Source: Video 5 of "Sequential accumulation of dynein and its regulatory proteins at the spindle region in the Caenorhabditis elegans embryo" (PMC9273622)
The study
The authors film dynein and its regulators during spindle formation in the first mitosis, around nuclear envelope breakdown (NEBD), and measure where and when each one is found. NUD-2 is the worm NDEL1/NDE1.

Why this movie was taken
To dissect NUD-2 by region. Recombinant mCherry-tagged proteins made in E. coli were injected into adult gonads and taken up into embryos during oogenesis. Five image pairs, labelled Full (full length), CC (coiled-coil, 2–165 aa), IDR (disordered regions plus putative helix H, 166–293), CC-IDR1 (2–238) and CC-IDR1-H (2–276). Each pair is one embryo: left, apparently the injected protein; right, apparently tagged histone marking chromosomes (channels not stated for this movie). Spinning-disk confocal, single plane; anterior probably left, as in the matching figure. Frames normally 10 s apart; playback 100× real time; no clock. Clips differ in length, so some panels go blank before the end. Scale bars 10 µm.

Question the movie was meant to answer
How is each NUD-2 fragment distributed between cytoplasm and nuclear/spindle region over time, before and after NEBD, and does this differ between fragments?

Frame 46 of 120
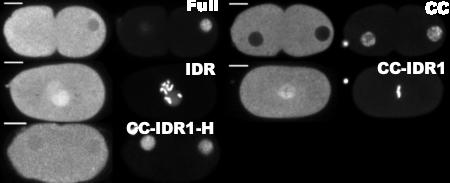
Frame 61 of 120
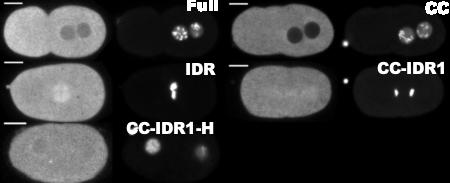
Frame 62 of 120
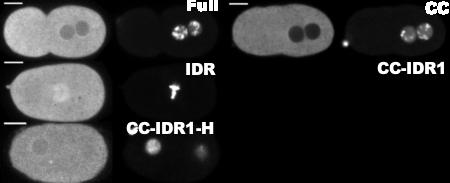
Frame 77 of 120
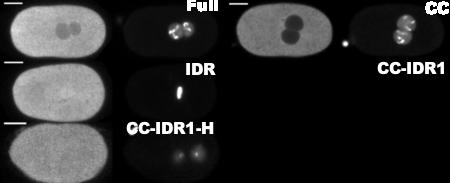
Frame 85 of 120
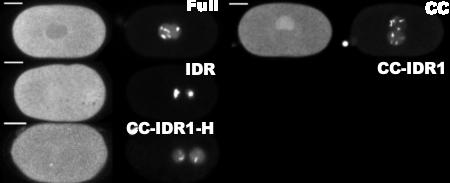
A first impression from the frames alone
Only the two fragments that contain residues 239-276 but lack the C-terminal tail or the coiled-coil fill pronuclei while free histone is still held inside. Seen: IDR (from about frame 40) and CC-IDR1-H (from about frame 93) exceed cytoplasm in the posterior pronucleus while its histone haze persists. CC and CC-IDR1 stay as dark holes until the haze falls, and Full sits between them. Extending CC-IDR1 by 38 residues makes the protein larger yet nearly abolishes exclusion, the opposite of a pure size filter. Inference: the H region promotes import or nuclear retention. Full contains H but is still partly excluded and enriches late, so the coiled-coil context or the tail after 276 may restrain it. That would be a gating behaviour inside NUD-2.

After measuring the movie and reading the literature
Helix-containing NUD-2 pieces enter nuclei before envelope opening
In one worm embryo each, the two NUD-2 pieces that keep a short helix rose above the cytoplasm in all 4 nuclei measured about 80 seconds before the nuclei had lost half their free histone, while the two pieces without it stayed out of all 4; the paper already plots this, and its own control shows that the bare red tag does much the same.

NUD-2 helps dynein work on the mitotic spindle, and in worm embryos it enters the nucleus before the envelope opens. This movie asks which part of it is needed.

First, what is missing. There is one embryo per construct, no helix mutant, no size-matched inert protein, no proof the injected proteins were intact, and no importin block on a fragment. The one relevant control goes against an import reading: the bare SBP-mCherry tag sits near 1.2 and rises to about 1.4 by NEBD.

What is seen holds up. I divided each pronucleus by nearby cytoplasm and timed it against the loss of free histone. The histone clock lags: CC, which is excluded, starts entering 4-6 frames before histone is half gone, so I compared at 8 frames before (80 s). IDR and CC-IDR1-H were above 1.05 in 4 of 4 pronuclei (1.10-1.17). CC and CC-IDR1 were excluded in 4 of 4 (0.34-0.48). Full was 0.81 in 2 of 2. The rise over baseline is clear for CC-IDR1-H (+0.15, +0.21), modest for IDR (+0.11, +0.09) and within patch noise for Full at that time. The anterior IDR clock is the least certain. CC-IDR1-H is slightly excluded (minimum 0.88) for most of the clip, then passes 1.05 at 12-15 frames before half-fall. Both pronuclei fill, with the posterior leading.

The envelopes were not generally open: dextrans of 40-150 kDa stayed out in 3 of 3 embryos, while endogenous NUD-2 entered early in 1 of 1, by the same measure.

None of this is new. Fig. 6 plots the same curves from 9-16 pronuclei each, the text names the helix, and the Discussion proposes that the tail folds onto the coiled-coil until released. Early entry of full-length NUD-2 was reported in 2018.

The cause is untested. IDR lacks the dimerising coiled-coil and may simply diffuse in. CC-IDR1-H is the informative construct: either the helix lets a large dimer through, which I favour at 55%, or part of its signal is broken-off tag. A tag mixture fits its curve before NEBD but not its retention afterwards, and fails for Full too. The paper's Ran argument concerns endogenous NUD-2, in embryos where NEBD could not be timed. The brake after residue 276 is a suggestion only; the paper prefers competition with endogenous protein.

Verdict: observation confirmed, already published; helix-dependent entry supported, active import and the brake not shown.

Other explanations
Probabilities are not exclusive; they concern different constructs.
1. Passive entry of a small monomer (IDR), about 65%. IDR lacks the dimerising coiled-coil; tag plus 128 residues is about 46 kDa (my estimate) near the about 40 kDa pore limit. Its curve resembles mCherry alone. Against: 40 kDa dextran is partly excluded (0.77), IDR ends slightly higher at NEBD and stays higher late.
2. Cleaved or truncated tag in the CC-IDR1-H preparation, about 25%. Purified by that tag; no gel or degradation check found by word search. About 90% mCherry-like plus 10% CC-like signal gives about 1.1 at -2 min and 1.29 at NEBD, near the curve (eye-read). Against: at +4 min it predicts about 1.1 but the curve is about 1.5; for Full, a 43% mix predicts about 1.58 at +1 min but the curve is about 1.35; CC and CC-IDR1 preparations show no such fraction.
3. Early leak of the envelope as the sole cause, about 10%. CC starts rising only at -6 to -4, while CC-IDR1-H passes 1.05 at -15 and -12. Part of the late rise (after -6) may be leak.
4. Pure size filter for CC-IDR1 versus CC-IDR1-H, under 10% if both are intact dimers.
5. Tail after 276 or coiled-coil context restrains H in Full, about 30%. Full 0.81 versus 1.10-1.17 at -8. The paper's alternative is competition with endogenous NUD-2. No test separates them; one could also be differing preparation quality.

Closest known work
Nearest: PMC9273622 (opened), the source itself: same fragments, same result, same kind of gating idea. Left over as new: only the missing comparison with the mCherry control, and the untested suggestion of residues 277-293 as a brake.
PMC5818066 (opened at passages): NUD-2::mCherry is enriched in pronuclei just before NEBD in the one-cell worm embryo; full length only, no fragments.
PMC10355831 (opened at passages): free histone equilibration marks permeabilisation in the worm zygote, and some pore parts leave earlier without loss of the barrier; not about NUD-2.
PMC10248797 (search abstract only): the Ndel1 C-terminal region contributes to dynein binding; the part shown has nothing on nuclear entry.

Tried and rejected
The first tracking run lost one Full pronucleus and used a shared cytoplasm ring; replaced in a check. The 80% haze clock was set aside because CC is already rising there (0.70-0.77) and it misfired for IDR anterior (frame 39); replaced by half-fall with an 8-frame margin. A dextran script failed and was rerun. The mCherry-plus-CC mixture was rejected as a full account of CC-IDR1-H and of Full after NEBD. Searches for Ndel1/NUD-2 helix-driven nuclear entry outside the source found none; they match titles and abstracts only.

